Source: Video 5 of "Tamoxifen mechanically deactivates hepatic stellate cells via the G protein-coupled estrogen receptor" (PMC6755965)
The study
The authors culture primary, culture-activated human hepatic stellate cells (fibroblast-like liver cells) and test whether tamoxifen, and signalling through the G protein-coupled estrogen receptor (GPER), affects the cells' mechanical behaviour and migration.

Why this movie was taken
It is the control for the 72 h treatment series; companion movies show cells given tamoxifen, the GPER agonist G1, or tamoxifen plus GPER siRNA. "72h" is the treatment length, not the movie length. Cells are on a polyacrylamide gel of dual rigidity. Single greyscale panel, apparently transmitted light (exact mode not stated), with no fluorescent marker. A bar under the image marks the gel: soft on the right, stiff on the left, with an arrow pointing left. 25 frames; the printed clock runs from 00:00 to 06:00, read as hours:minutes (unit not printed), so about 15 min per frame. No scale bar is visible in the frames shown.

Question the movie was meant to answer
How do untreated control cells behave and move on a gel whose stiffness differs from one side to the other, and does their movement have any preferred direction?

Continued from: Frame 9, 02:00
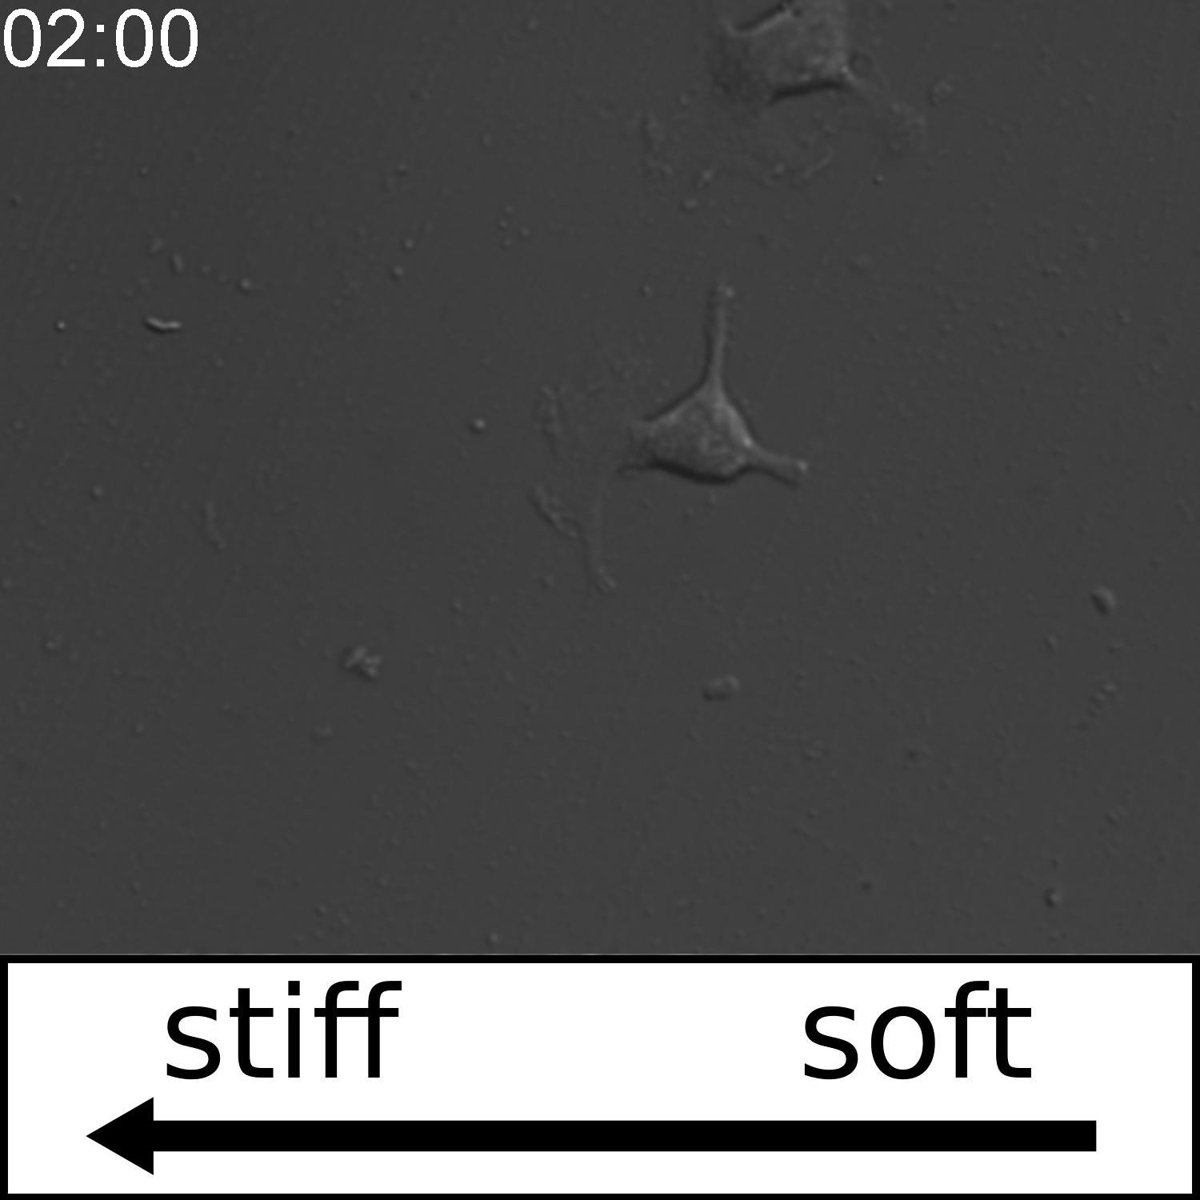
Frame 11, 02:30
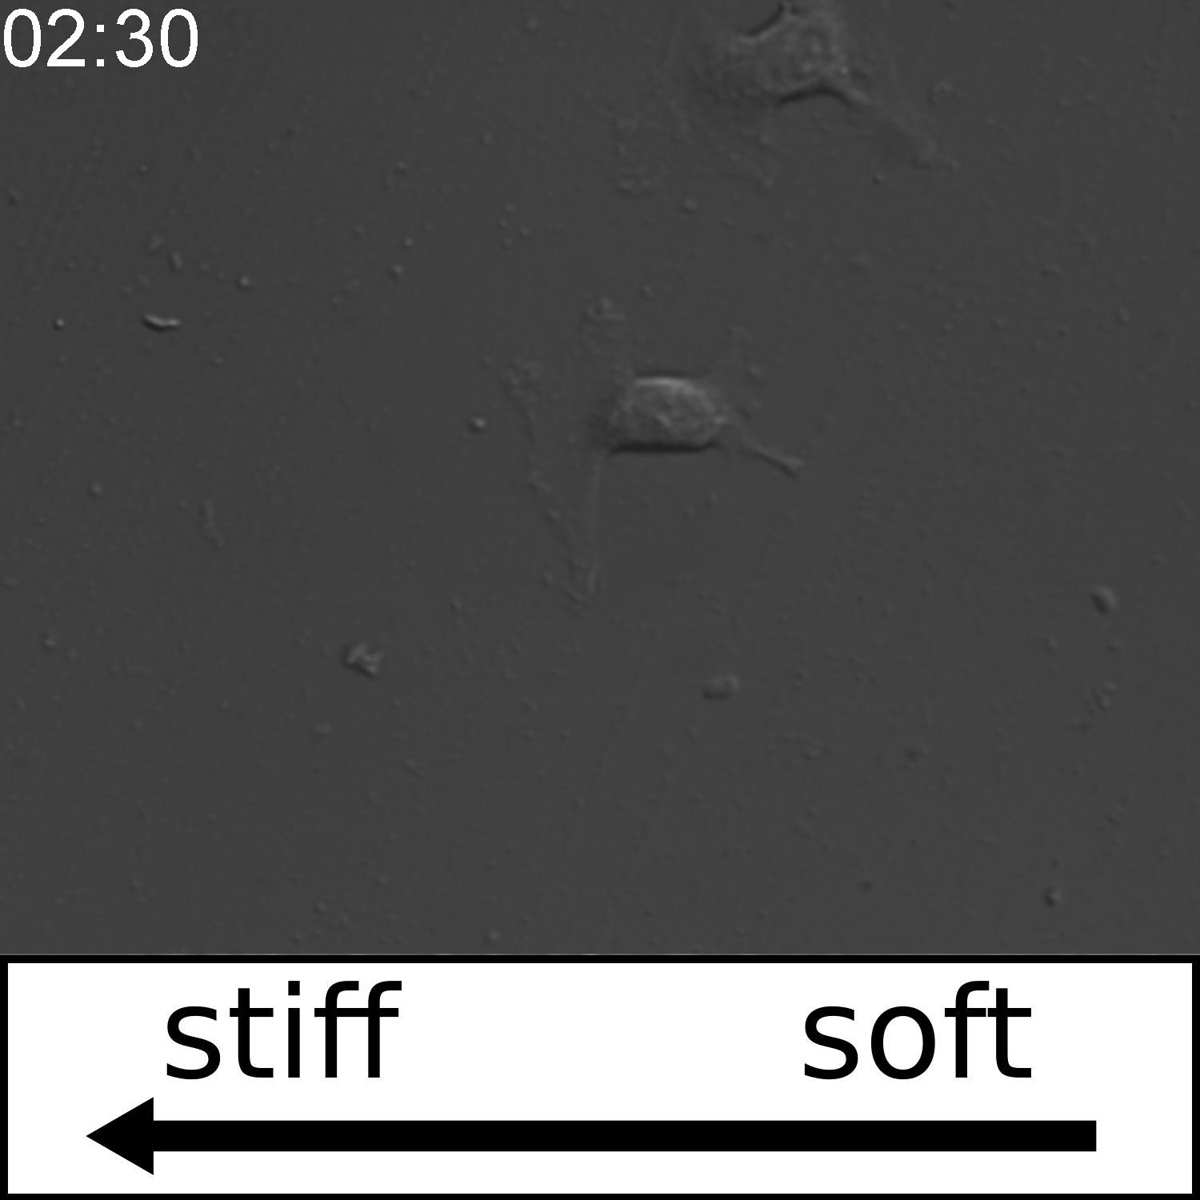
The stellate cell is organising into a front and a tail, with its body now following the lamella toward stiff gel. The arm reaching toward the neighbour is gone by 02:15, and its cytoplasm has probably recoiled into the body, which becomes thicker and blunt-ended. On the soft side, the stump left at 02:00 is still anchored: its tip stays put and it thins into a tail as the body shifts by about a third of its length, again more stiffward than toward the neighbour. At the front, the thin sheet fills in up to a more continuous edge, and a new ruffled lobe grows out beside the lost arm, probably by renewed branched-actin assembly.

This strengthens the case for stiffward migration, but a faint new protrusion on the soft-facing shoulder shows that polarity is incomplete, and one cell's path cannot separate durotaxis from persistent random movement.

The neighbour keeps spreading, but part of its lamella has pulled into a taut arc beside a lengthening soft-side process, so it shows no clear stiffward bias.

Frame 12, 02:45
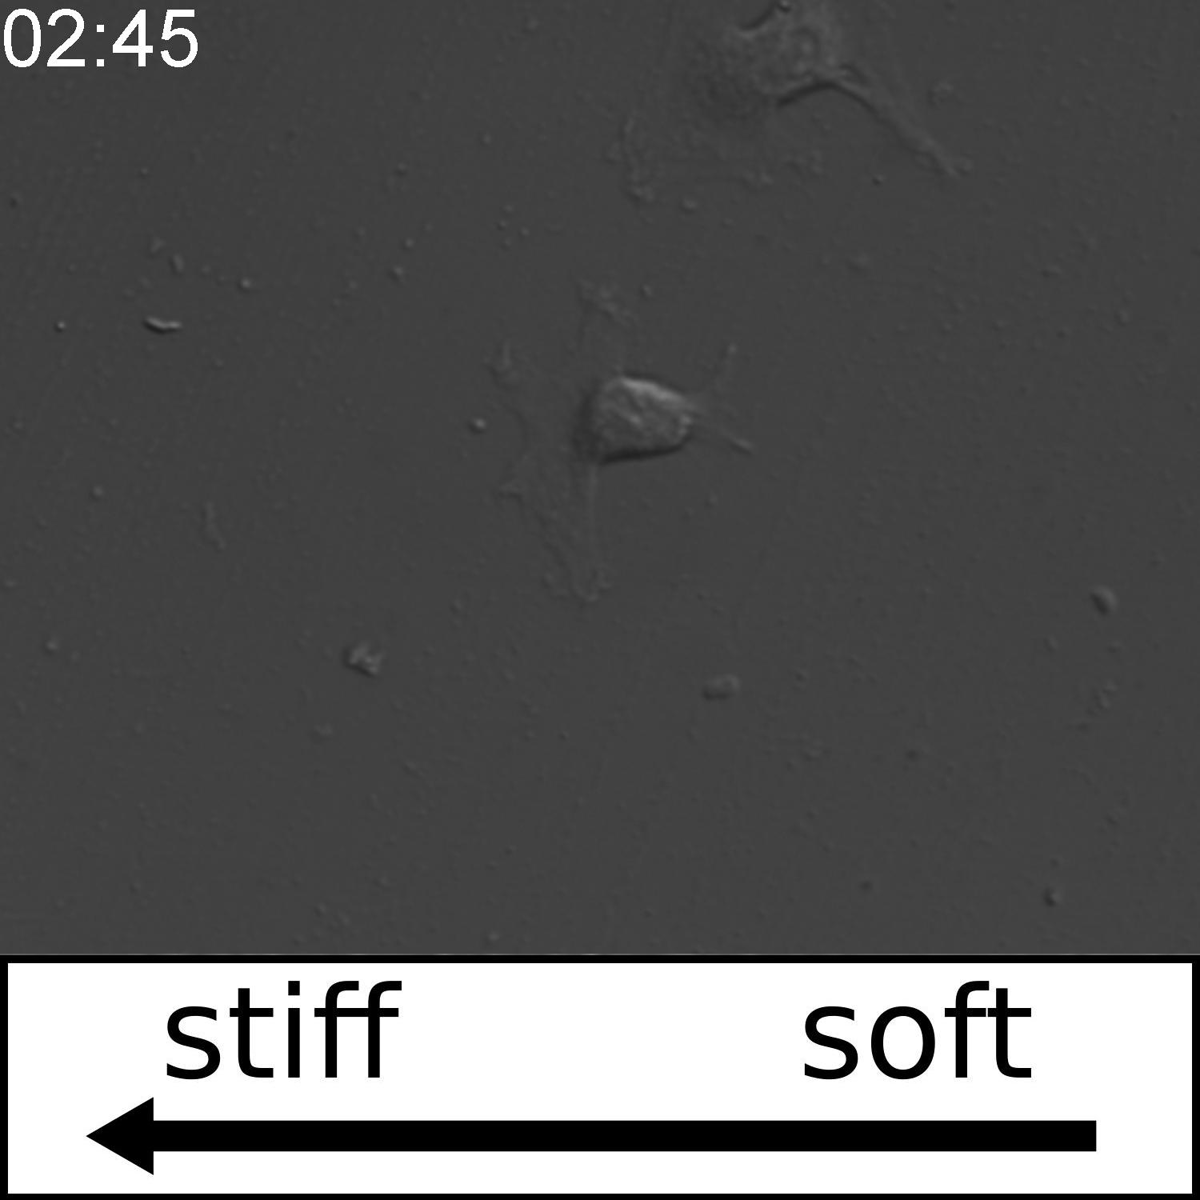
The stellate cell completes a step it had only prepared: its rear anchor slips and the body is drawn in behind the lamella. The soft-side tail tip, fixed until 02:30, moves stiffward by about a third of a body length and the tail thins. The body shifts by about a quarter of its length, almost wholly stiffward, its rear advancing more than its front. It becomes a shorter wedge, broad toward the lamella, as expected if actomyosin pulls a weakened rear forward against firmer front adhesions.

The soft-facing protrusion mentioned at 02:30 now looks more like a retraction fibre: its tip hardly moves while its strand stretches behind the body. The front gains less ground, with two corners advancing around a taut inward arc, while the foot pointing away from the neighbour holds its place. Rear release therefore sets the pace here, which suits durotaxis but also ordinary persistent migration.

The neighbour's soft-side process lengthens again, so the two cells do not share a stiffward bias.

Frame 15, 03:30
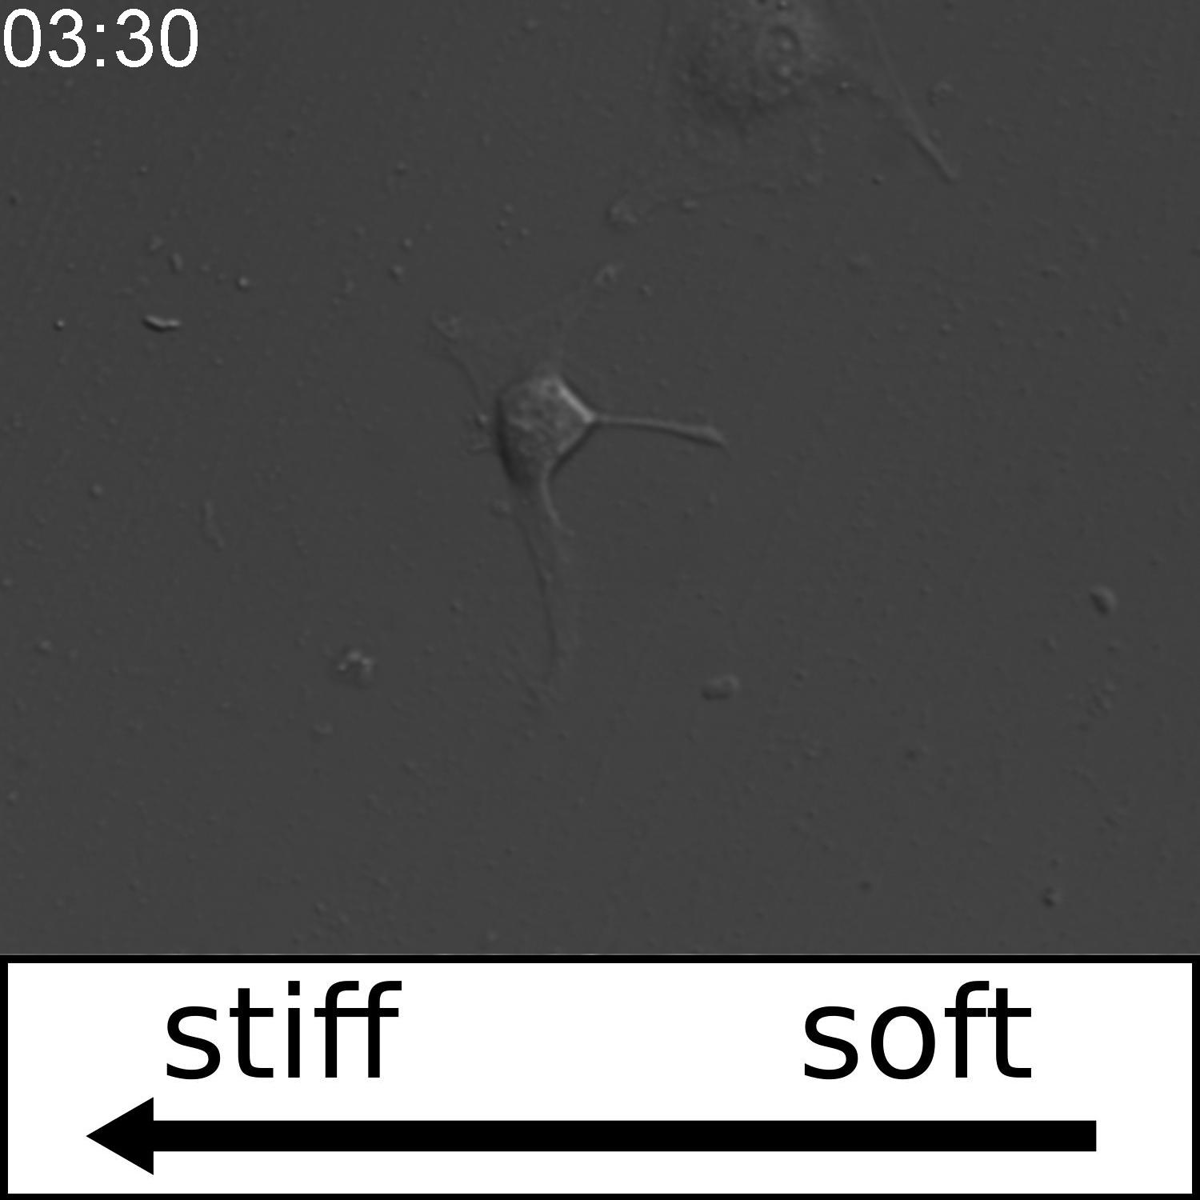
The stellate cell now hauls its body stiffward faster than it frees its rear, moving nearly one body length in three fairly even steps. The soft-side tip creeps only about a third as far, so the two rear strands give way to one longer, thicker, taut process. This tail may contain contractile actin or microtubules. Rear release therefore did not keep setting the pace, as the 02:45 note suggested; probably actomyosin pulls the body toward firmer front anchors.

The body nearly reaches the inward arc between the front corners, where small ruffles appear by 03:30. The corner nearer the neighbour advances, while the other barely moves. Yet the largest protrusion runs away from the neighbour, across the stiffness axis, gaining about a body length and thickening at its base. As the body moves past the ruffled lobe first seen at 02:30, that lobe narrows into a second cross-axis process with a small ruffled tip. By 03:30 it points at the neighbour's lamella across a gap of about half a body length. Body displacement supports durotaxis more than protrusion direction does.

The neighbour keeps flattening, with its nucleus already visible at 02:45. Between 03:15 and 03:30 its taut arc gives way to thin lamella spreading toward this cell. Its soft-side tip stays anchored.

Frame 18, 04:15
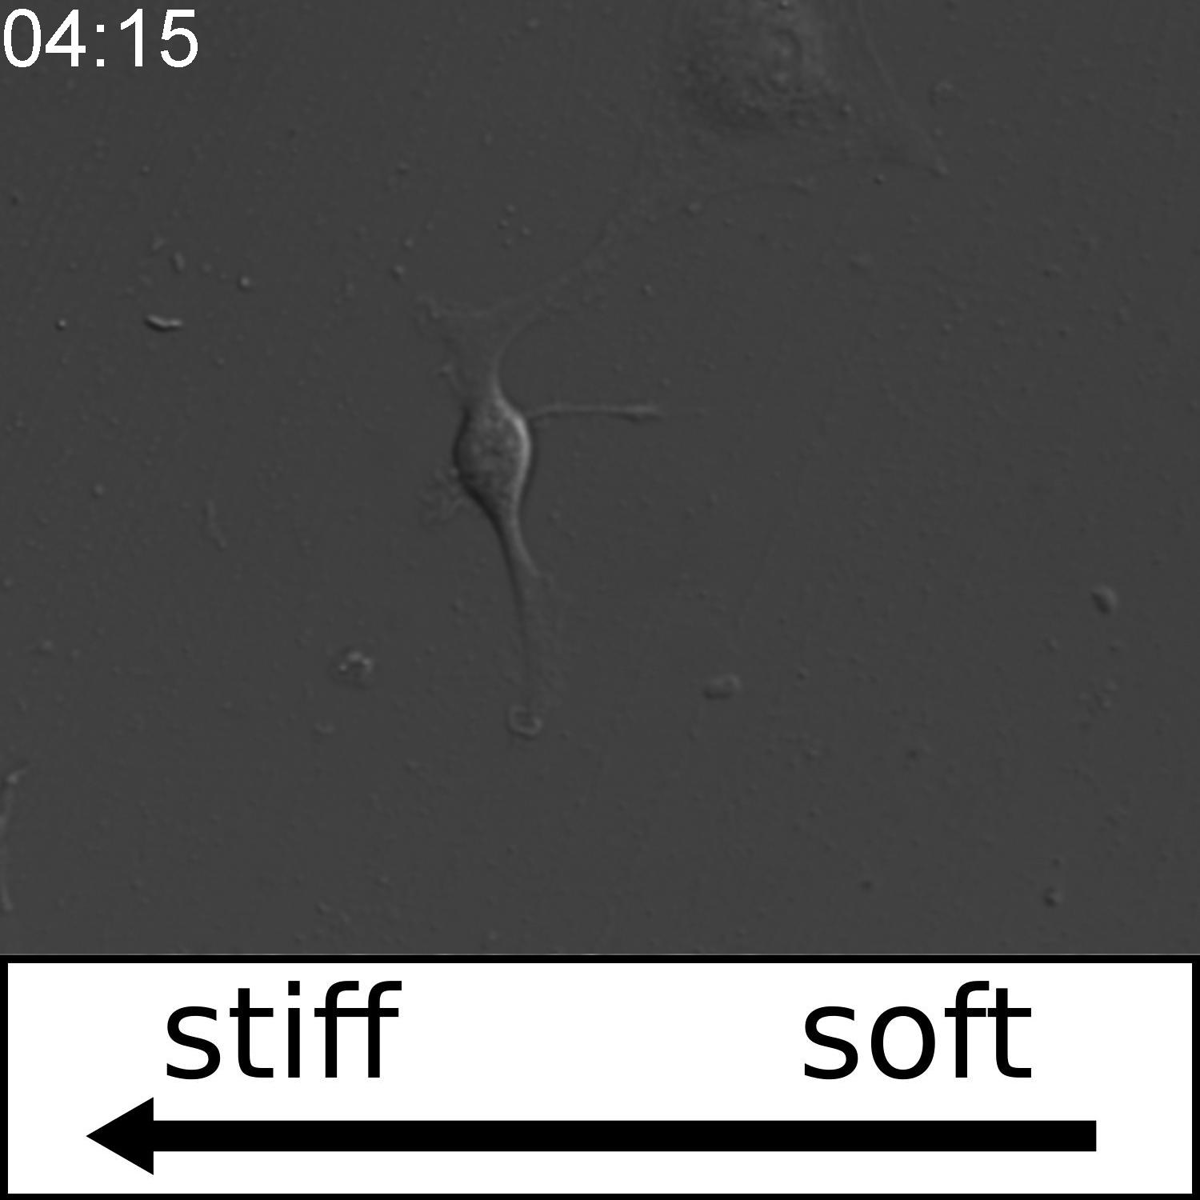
The stellate cell frees its soft-side anchor but turns its main axis across the stiffness difference. Its tail tip holds until 03:45, then slips stiffward, mostly by 04:00, leaving a faint strand, probably a retraction fibre. The tail thins without shortening much, as expected if actomyosin tension outlasts weakening adhesions. The body still moves stiffward by over half its former width, but in shrinking steps and with a drift away from the neighbour.

By 04:15 it is a spindle strung between the lamella and the thickened process pointing away from the neighbour, which gained ground early and then stalled, ending in a small rounded foot. Opposing pulls from these two poles probably limit stiffward progress, with only a small ruffled sheet growing on the stiff-facing flank.

The neighbour is only slightly thinner. The thin process this cell already had pointing at it is beaded at 04:00, with a narrow gap still visible before the neighbour's lamella. By 04:15 the two join in one continuous faint band, although overlap is unresolved. Stiffward steps were already shrinking while the gap was visible, so contact could influence steering from now on but does not obviously explain why the slowing began. A process, probably from a third cell, appears at the stiff edge of the field.

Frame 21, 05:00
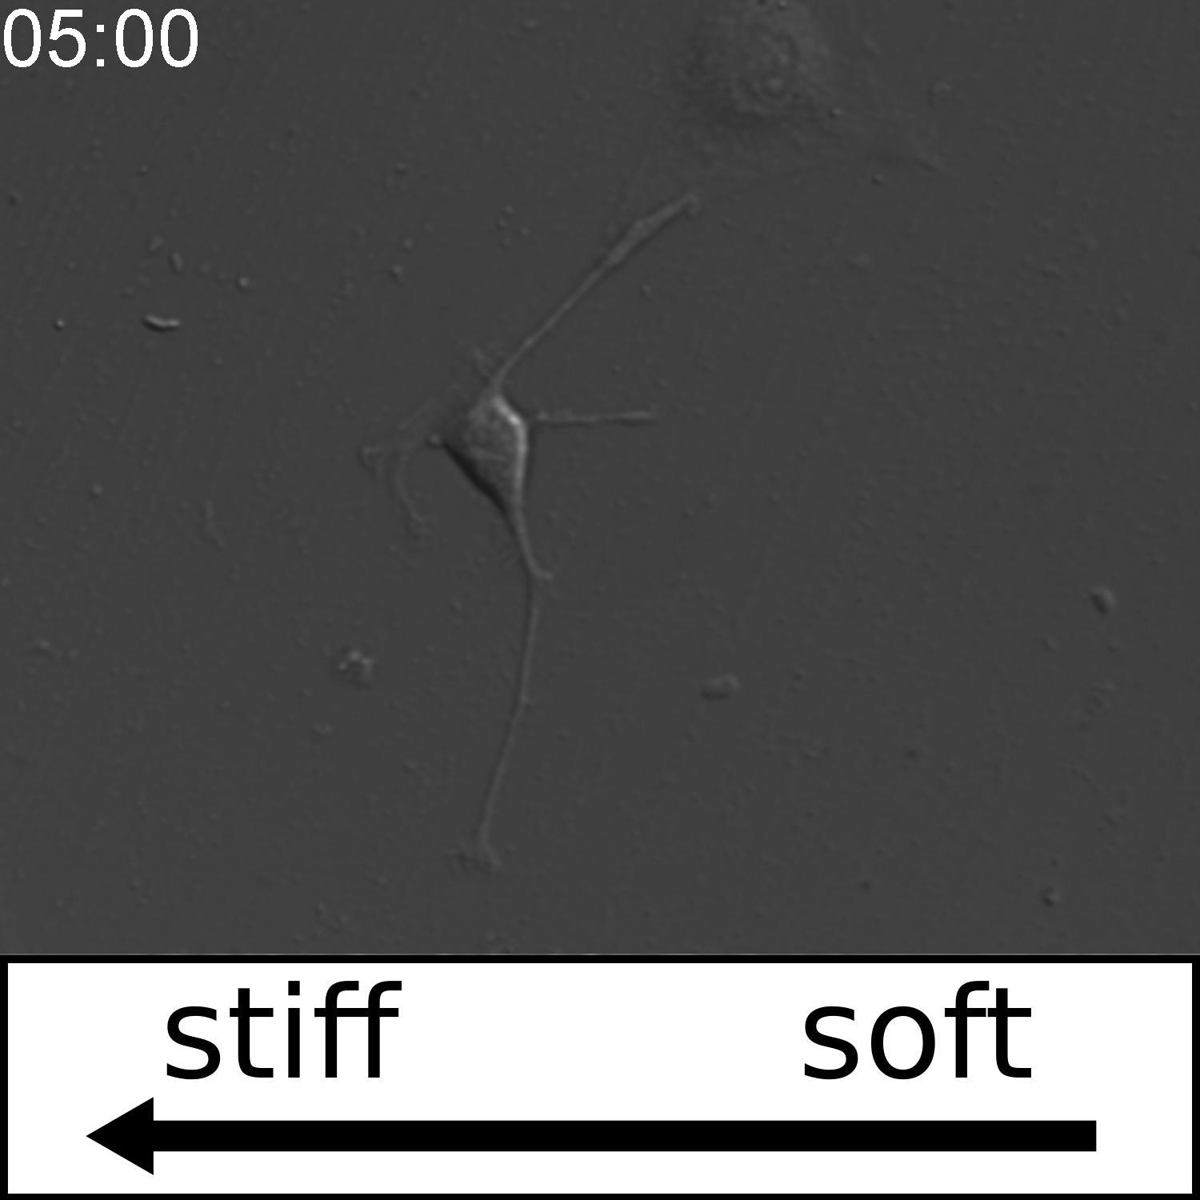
The stellate cell loses its stiff-side front and makes no further stiffward progress, rebuilding itself around thin arms. The body has already stopped by 04:30, while the front corner that held through earlier advances still grips; that corner is gone by 04:45. Losing the anchor therefore did not start the stall. The body does not spring back afterwards either, so opposing pulls from its remaining arms are probably nearly balanced.

Meanwhile, the arm toward the neighbour, thin until 04:15, thickens and straightens, its tip advancing into the neighbour's faint margin. It now looks like a load-bearing link between the two cells, though tension is not measured here. The opposite process restarts, gaining about a body length in steady steps with a slight stiffward bend, while narrowing to a strand, probably supported by actin bundles or microtubules.

The flank sheet reaches stiffward by 04:45 and draws the body to a point, but thins to two strands by 05:00. The soft-side strand also holds. Stiffward probing thus continues without displacement, weakening the case for sustained durotaxis. The process at the stiff edge of the field withdraws from view.

